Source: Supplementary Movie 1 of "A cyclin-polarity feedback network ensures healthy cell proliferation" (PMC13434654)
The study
The authors use budding yeast (Saccharomyces cerevisiae) to study how cell polarity, set up by the GTPase Cdc42 to choose an axis for growth and division, relates to the cell cycle. They compare wild-type cells with a mutant, bem1lip cdc24lip, in which two Cdc42 activators bind membrane lipids poorly.

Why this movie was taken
It is the wild-type control for the mutant movie. Cells express Sec3-GFP (green), a subunit of the exocyst whose localization depends on Cdc42 activity; it is used as a polarity marker. Grey is the transmitted-light (DIC) image, used to see cell outlines, buds and cell separation. Single panel; spinning-disk confocal, maximum-intensity projection of a z-stack. Living cells on an agar pad at 22-25 °C. The clock is hours:minutes, 00:00 to 02:12 over 45 frames, so about 3 min apart. Scale bar 5 µm. Any arrow is an annotation added by the authors. The paper's figure counts time from cell separation; the movie clock may not use the same zero.

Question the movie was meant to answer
Where is Sec3-GFP in a normal cell, and how does its position change over time in relation to cell separation and budding?

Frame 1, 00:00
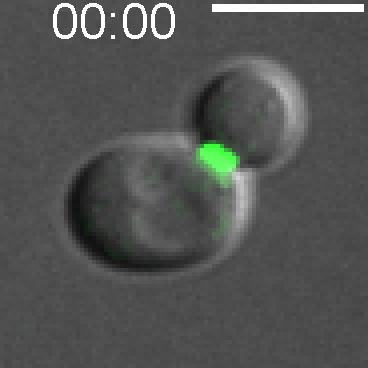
A budding yeast mother and her large daughter are at the end of a division cycle, with exocytosis aimed at the neck that joins them. Yeast grows where Cdc42 is active: Cdc42-GTP orients actin cables, which carry secretory vesicles, and helps position the exocyst, the complex that tethers those vesicles to the plasma membrane. Sec3 is one of its membrane-binding subunits, so Sec3-GFP reports where secretion is being targeted, and only indirectly where Cdc42 is active. In other work, the exocyst marks the bud tip during bud growth, moves to the neck for cytokinesis and septum building, then gathers at a new site in G1, usually beside the old neck in haploid cells. This wild-type movie asks when and where that last switch occurs relative to separation and budding.

Here Sec3-GFP forms a single dense band about 1.3 µm wide across the neck, with almost none at the daughter's far tip, so bud-tip growth has probably ended and vesicles are serving division. The outlines still meet at the neck, but DIC cannot show whether the cytoplasms are already sealed apart. A weak shoulder extends into the mother beside the neck, and a fainter patch lies farther along her cortex; either could be early repolarization, but one frame cannot establish that.

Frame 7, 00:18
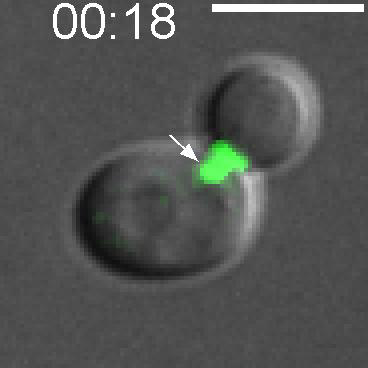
The mother is setting up a second site for exocytosis beside the neck while still attached to her daughter. Sec3-GFP stays in a compact neck band through 00:06. At 00:09 weak signal reaches onto the mother's cortex on both flanks of the neck: a short arm on one side, and on the other a thin arc about 2 µm long where the earlier faint patch lay. At 00:12 the signal beside the band is broader and diffuse. By 00:15-00:18 the arm's side has condensed into a dense patch touching the band, where the authors' arrow points, and the opposite arc has faded.

Spread, loss on one flank and focusing within about 6-9 min fit competing Cdc42 clusters that feed back on themselves, with a bias probably set by bud-site landmarks and Rsr1. The movie does not show which activator acts. In other work Bud3 activates Cdc42 first in haploid early G1 (PMC7328677), and the Bem1-Cdc24 loop engages once G1-Cdk1 is active (PMC5536948). Gps1 and Rga1 probably hold Cdc42 down inside the division site itself (PMC3582507), which would place the patch beside it. Recruitment of Sec3 from the cytoplasm and transfer from the neck are both possible. The daughter shows no comparable patch; in other work daughters often have a longer G1. The neck band persists, so septum-directed secretion and repolarization apparently overlap before visible separation.

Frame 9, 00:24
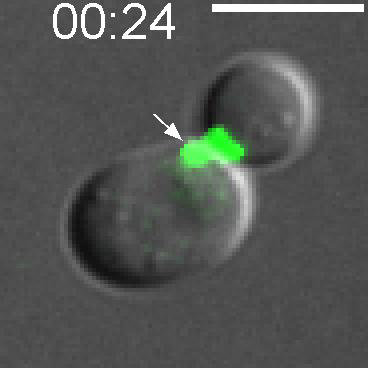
Mother and daughter have probably separated between 00:21 and 00:24, with the mother already polarized. Their outlines barely change to 00:21; by 00:24 the mother has swung as a unit while the daughter hardly moves, and the mother's edge can be followed beneath the neck signal. Such an abrupt hinge-like shift fits wall-degrading enzymes, chiefly the chitinase Cts1 plus glucanases, loosening the septum so turgor rounds the abutting walls. The cells still touch, so residual wall may hold them together.

The Sec3-GFP patch turns with the mother and stays just beside the old neck, so its apparent shift is mostly cell rotation, not migration along the cortex. The neck band persists and now lies mainly against the daughter's edge, perhaps marking exocytosis on her side of the septum, although projection cannot assign it to one membrane. With no bud visible, the mother chose her new axis, by this marker, about 6-9 min before separation.

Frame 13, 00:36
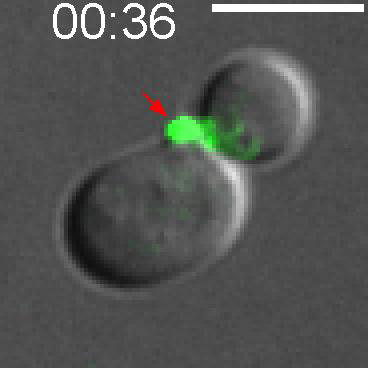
The mother begins to bud at the site she chose before separation, while the neck gives up its exocyst. The Sec3-GFP patch stays compact, and relative to her body its outer edge has moved outward by about 0.3 µm between 00:24 and 00:30, when the authors' arrow turns from their mark for polarization to their mark for an emerged bud. By 00:36 the edge has advanced about 0.8 µm and lies clearly outside her outline, although DIC does not yet resolve a clear bud wall. Polarization thus precedes outgrowth by roughly 15 min, and outgrowth starts only about 6 min after the inferred separation. In other work, G1 cyclin-Cdk1 activity and septin assembly occupy this interval, and focused exocytosis then supplies membrane and wall enzymes for a bud.

The neck band holds its shape to 00:27, thins at 00:30 and is largely lost by 00:36, leaving a tapering strand and weak, patchy signal over the daughter's neck-facing end. This suggests septum-directed secretion is ending; in other work Rho1 keeps the division site polarized only until separation is complete (PMC3582507). Released exocyst could feed the bud site, but the movie cannot trace molecules. The daughter's faint signal may be dispersing remnants or early repolarization; it has not focused.

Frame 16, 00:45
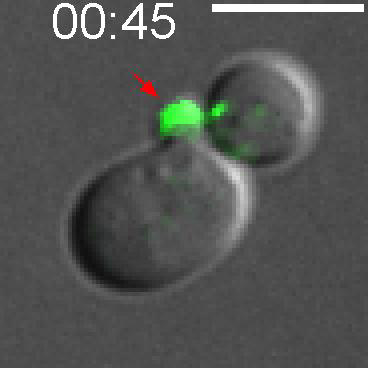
The mother now has a small bud, and exocytosis is concentrated at its growing end. DIC shows a bud edge around the Sec3-GFP from 00:39-00:42, dark along its flank, and by 00:45 also pale beyond its tip. The signal has broadened from a compact patch into a dome-like cap, brighter distally than at its base, and its tip has advanced about 0.6 µm relative to her body since 00:36. The wall now visible in DIC supports bud emergence at the site chosen before separation. Vesicles delivered along actin cables probably supply membrane and wall-building enzymes to this tip, where turgor can expand the newly made wall.

The neck strand breaks up by 00:42, so secretion toward the old division site has largely ended. The daughter's signal shifts from patches at 00:39 to a diffuse area at 00:42, then a small bright spot near the mother's bud. Unstable polarity clusters in a longer G1 could explain this, but mobile exocyst-bearing vesicles could too; she has no sustained axis yet.

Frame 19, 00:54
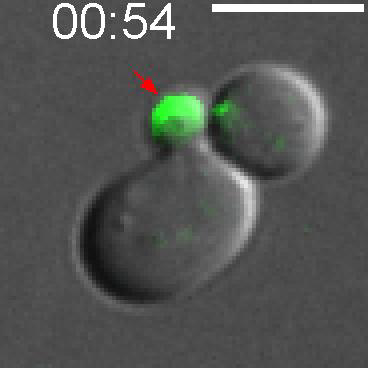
The mother's bud is in apical growth, with secretion now strongly biased toward its distal surface. Relative to her body, the tip has advanced roughly another 0.4 µm in 9 min and the bud has widened to about 2 µm, with a clearer waist at its base. Sec3-GFP fills more of this dome but is brightest distally, fading toward the waist. Actin cables probably keep delivering vesicles there, while septins, not labelled here, are expected to hold the new neck narrow. No neck band has formed, as expected well before cytokinesis.

The unbudded daughter still has no stable axis. Her brightest spot lies on the bud-facing side at 00:48, about 1.6 µm away near the mother at 00:51, then back on the bud-facing side at 00:54, weaker. This fits transient polarity clusters that form and collapse before G1 Cdk activity stabilizes one; in other work Cdc42-GTP clusters wander in G1, most clearly in daughters (PMC7328677). With 3 min sampling, a moving cluster, separate clusters or mobile exocyst-bearing vesicles would look alike.

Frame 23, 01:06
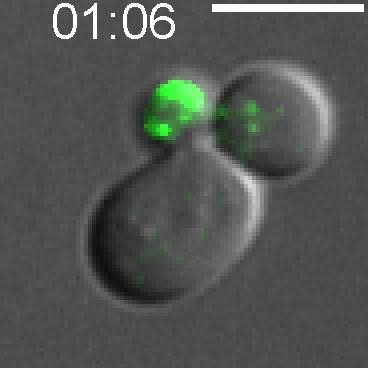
The mother's bud is still elongating under a secretory cap that covers only part of its surface. Relative to her outline, the tip advances roughly another 0.5 µm in 12 min, and the bud widens to about 2.5 µm. As it enlarges, Sec3-GFP resolves into a crescent over the distal cortex with a dimmer interior. The crescent leans away from the daughter at 01:00 and toward her by 01:06, so the growth zone probably shifts within the tip while Cdc42 feedback keeps it there. A separate bright spot appears near the bud base at 01:03, then on the flank away from the daughter at 01:06. A secondary polarity cluster or a group of exocyst-bearing vesicles could explain it; it is not a cytokinetic neck band.

The daughter remains unbudded about 40 min after separation. Her signal focuses on the bud-facing side at 00:57, scatters at 01:00, refocuses there at 01:03 and weakens by 01:06. Repeated return suggests a local bias, probably from landmarks near the old division site, that she cannot yet stabilize.

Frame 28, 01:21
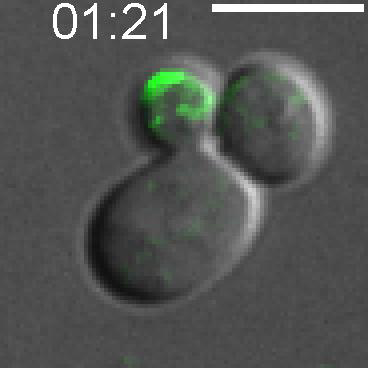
The mother's bud keeps growing, but its secretory zone now wanders and spreads, perhaps the start of the apical-to-isotropic switch. Relative to her outline, the tip advances roughly 0.4 µm and the bud widens to about 3 µm, while its base stays narrow. The Sec3-GFP crescent runs down the daughter-facing flank by 01:12, recenters at 01:15, then extends down the opposite flank at 01:18. By 01:21 it is split into a bright distal arc and a weaker curl facing the daughter. In other work, Clb-Cdk1 drives such dispersal, but one split frame could equally be polarity wandering. The earlier spot near the bud base was gone by 01:09, so it was transient.

The daughter, unbudded nearly an hour after separation, forms a bud-facing cortical arc at 01:09, a cluster nearer the mother at 01:15, then a bud-facing spot at 01:18. All dissolve into weak scatter by 01:21, so she still cannot hold an axis. Her outline looks longer then, possibly just tilting.

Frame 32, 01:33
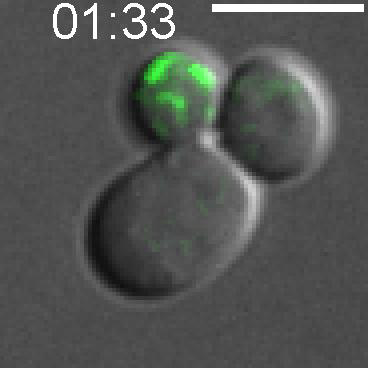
The mother's bud now secretes from several competing patches rather than one stable cap, strengthening the idea that growth is becoming less apical. Sec3-GFP lies at the tip and along the daughter-facing flank at 01:24, splits into two distal patches at 01:27, merges into a broad cap at 01:30, then splits again by 01:33 with weaker signal nearer the base. The central spots could be on the upper or lower cortex, since the z-stack is projected. Relative to the mother, the bud lengthens only about 0.3-0.5 µm and widens to just over 3 µm. Weakening Cdc42 focus, probably through Clb-Cdk1, would distribute wall delivery this way, but the distal bias persists, so the switch is incomplete. With no neck band, cytokinetic secretion has not begun.

The daughter remains unbudded about 70 min after separation. A bright spot appears away from her bud-facing edge at 01:24, then disperses into weak scatter, so the earlier inferred bias toward that edge now looks less secure. Her longer outline of 01:21 persists, which suggests she has settled into a new tilt.

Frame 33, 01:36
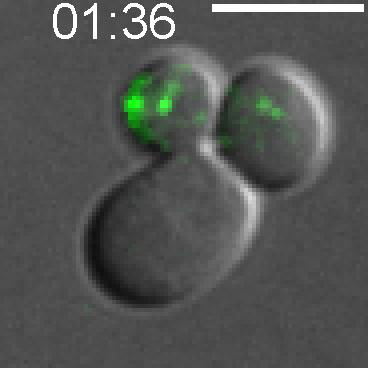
The bud has largely given up its distal secretory bias, which strengthens the case for a switch from apical toward more isotropic growth. Within 3 min, both bright distal Sec3-GFP patches are lost. Most signal now forms an arc along the flank facing away from the daughter, reaching down toward the bud base, with a separate spot over the bud's middle and only faint traces at the tip. At any instant secretion is still patchy, so growth may become rounder because short-lived sites move around and average out over the surface. Clb-Cdk1 weakening of tip-focused Cdc42 probably permits this, but one frame could still be polarity wandering that returns to the tip. No neck band has formed, so this is not yet cytokinetic targeting.

The daughter, still unbudded more than 70 min after separation, regains a small paired cluster away from her bud-facing edge. It may lie on her upper or lower cortex, and whether it will persist is unknown.

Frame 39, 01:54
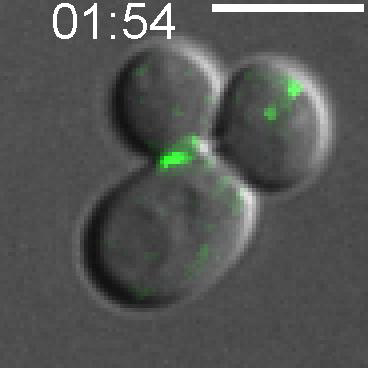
The mother and bud have turned their exocytosis from bud growth to division. Sec3-GFP first spreads from one flank around much of the bud's cortex by 01:39-01:45, without returning to a stable tip cap, so the isotropic switch is now better supported than polarity wandering. It then weakens to scattered spots by 01:51, and within the next 3 min a dense band spans the neck while the bud is nearly emptied. Falling Clb-Cdk1 activity and the mitotic exit network probably drive this redirection, guiding vesicles to the septin-marked neck for membrane closure and septum building. Redistribution of existing Sec3 would fit this, but molecules are not tracked.

Weak patches also appear along the mother's daughter-facing cortex from 01:48, before the band, and are fading by 01:54. They may be exocyst returning to her cortex, but they have not focused into a new axis.

The daughter, still unbudded about 90 min after separation, forms a bright bud-facing arc at 01:42, loses it by 01:45, and by 01:54 has a cluster near her opposite edge, further weakening the idea of one fixed bias.

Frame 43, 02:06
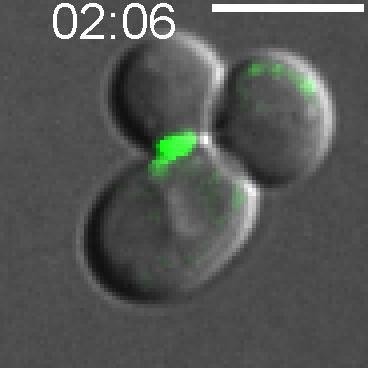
The mother and bud are in the secretory phase of division, and the mother may already be starting her next polarity site. The Sec3-GFP band thickens along the cell axis from about 0.5 µm at 01:54 to about 0.75 µm at 01:57 and nearly 0.9 µm by 02:03, while the bud is cleared of signal. Exocyst on both sides of a forming septum would fit, but projection cannot separate the two membranes. Faint signal beside the band on the mother's side at 02:03 becomes a distinct arm by 02:06, on the flank away from her first daughter. This resembles the arm at 00:09, suggesting a cycle near two hours, though it has not focused into a patch. The weak signal on her daughter-facing cortex flickers without strengthening. Separation is not yet visible.

The daughter, unbudded about 100 min after separation, gathers a bright cluster at 02:00, then disperses it into several spots along her far edge by 02:06. Her signal now favours the half away from the mother, but no single site has won.

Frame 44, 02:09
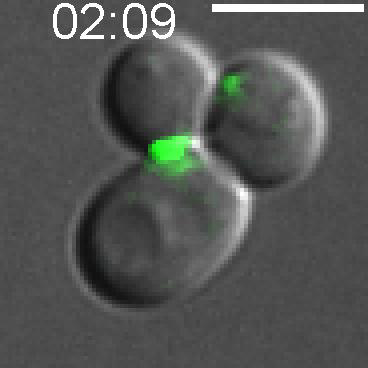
The mother is probably starting to repolarize beside the neck while division is still under way. The dense Sec3-GFP band stays across the neck, but the narrow arm of 02:06 has given way to a dimmer, diffuse zone about 1.5 µm wide along her side of the band, strongest from its middle toward her first daughter. The arm was therefore not a fixed new site. The broad stage resembles 00:12, just before a patch condensed, so Cdc42 activity may be exploring the cortex near the old neck before feedback focuses it. A tilted septal ring seen in projection could also look like this. The cells drift together without the hinge-like swing of 00:24, so separation is not yet visible.

The first daughter, unbudded about 105 min after separation, has lost her far-edge spots and now has one compact cluster on the side facing the new bud. Competition may have left one winner, but earlier clusters looked similar and collapsed.

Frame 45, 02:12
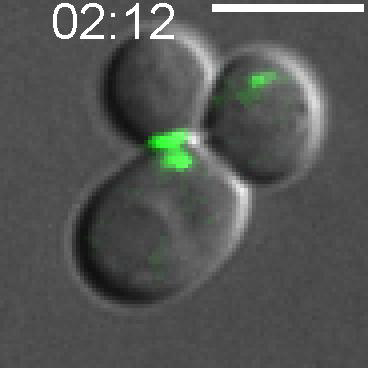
The mother has focused her next polarity site beside the neck, apparently before separating from her second bud. Within 3 min, the diffuse zone has condensed into a dense Sec3-GFP patch about 1 µm wide, on her side of the band and toward her first daughter. This supports repolarization over a tilted septal ring, and suggests the arm at 02:06 was a losing or exploratory site. The diffuse-to-patch sequence repeats 00:12-00:15, so her polarity cycle takes just under two hours. Cdc42 feedback probably focused the patch, with landmarks keeping it near the division site. The neck band persists but is thinner, perhaps because some exocyst moved to the patch, though molecules are not tracked. The second bud shows no patch. The cells shift slightly without a clear hinge-like swing, and the movie ends before separation can be confirmed.

The first daughter, unbudded about 110 min after separation, loses her bud-facing cluster; a weaker, elongated one lies about 0.8 µm away. The apparent winner at 02:09 did not hold.

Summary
Budding yeast reuses one secretory targeting system, in turn, for budding and division. Cdc42 orients actin cables and exocyst, with Rho1 also helping hold exocyst at the division site, and Sec3-GFP reports where exocytosis is aimed. At 00:00 a Sec3 band marks the mother-daughter neck. At 00:09-00:12 weak, diffuse signal spreads over the mother's cortex on both flanks of it, then one side condenses into a patch by 00:15-00:18, probably through Cdc42 feedback guided by landmarks. The cells probably separate at 00:21-00:24, when the mother swings like a hinge. A bud begins to emerge at the patch by about 00:30, where the authors mark it, the neck band is largely lost by 00:36, and DIC shows the bud by 00:39-00:45. Sec3 caps the bud tip until about 01:06, wanders and splits until 01:33, then spreads around the cortex by 01:45, consistent with an apical-to-isotropic switch. It weakens by 01:51 and marks the new neck at 01:54. By 02:12 the mother has focused another patch beside that band, just under two hours after the first. Her first daughter forms only transient clusters and has not budded when the movie ends.

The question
In the mother, Sec3-GFP goes from the old neck to an adjacent G1 patch, then the bud tip, the wider bud cortex and the new neck. The patch appears about 6-9 min before inferred separation and roughly 15 min before outgrowth begins, and overlaps the neck band (00:09-00:30). The bud then grows at that site (00:30-00:45). The movie answers location and order clearly for this mother, but separation timing only partly: DIC shows a swing at 00:24, not septum cleavage, and frames are 3 min apart. The second patch (02:12) supports the order, but the movie ends before separation. The daughter shows that focusing does not always lead promptly to budding. This is one lineage, although a wild-type cell in the paper's Supplementary Movie 8 passes through the same band, adjacent patch and bud.

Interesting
The first daughter repeatedly forms and loses clusters at different sites for about 110 min after separation. In other work, Cdc42-GTP clusters wander in the long first part of a daughter's G1 (PMC7328677), and stable, Bem1-dependent polarity needs Cdk1 activation (PMC5536948). Polarity may thus assemble here before the G1 switch can stabilize it. The turnover is clear; the cause is a guess, and vesicles could contribute. Imaging Whi5 with a Cdc42-GTP reporter, at faster intervals and in ace2Δ daughters, would test it.

Both mother cycles pass from diffuse signal to a focused patch within about 3-6 min, and each time signal on the opposite flank is lost: the arc of 00:09-00:12 and the arm of 02:06. This suggests competition between sites beside the old neck. I am moderately confident, since projection may mislead. Full 3D imaging with a septin marker, in wild-type and rsr1Δ cells, would help.

After inferred separation, the neck band lies mainly against the daughter's edge and lasts several minutes. It could reflect secretion that finishes her side of the septum, perhaps including daughter-biased wall enzymes. I have low confidence about which membrane it marks. Two-colour imaging with a membrane marker and tagged Cts1 could resolve this.

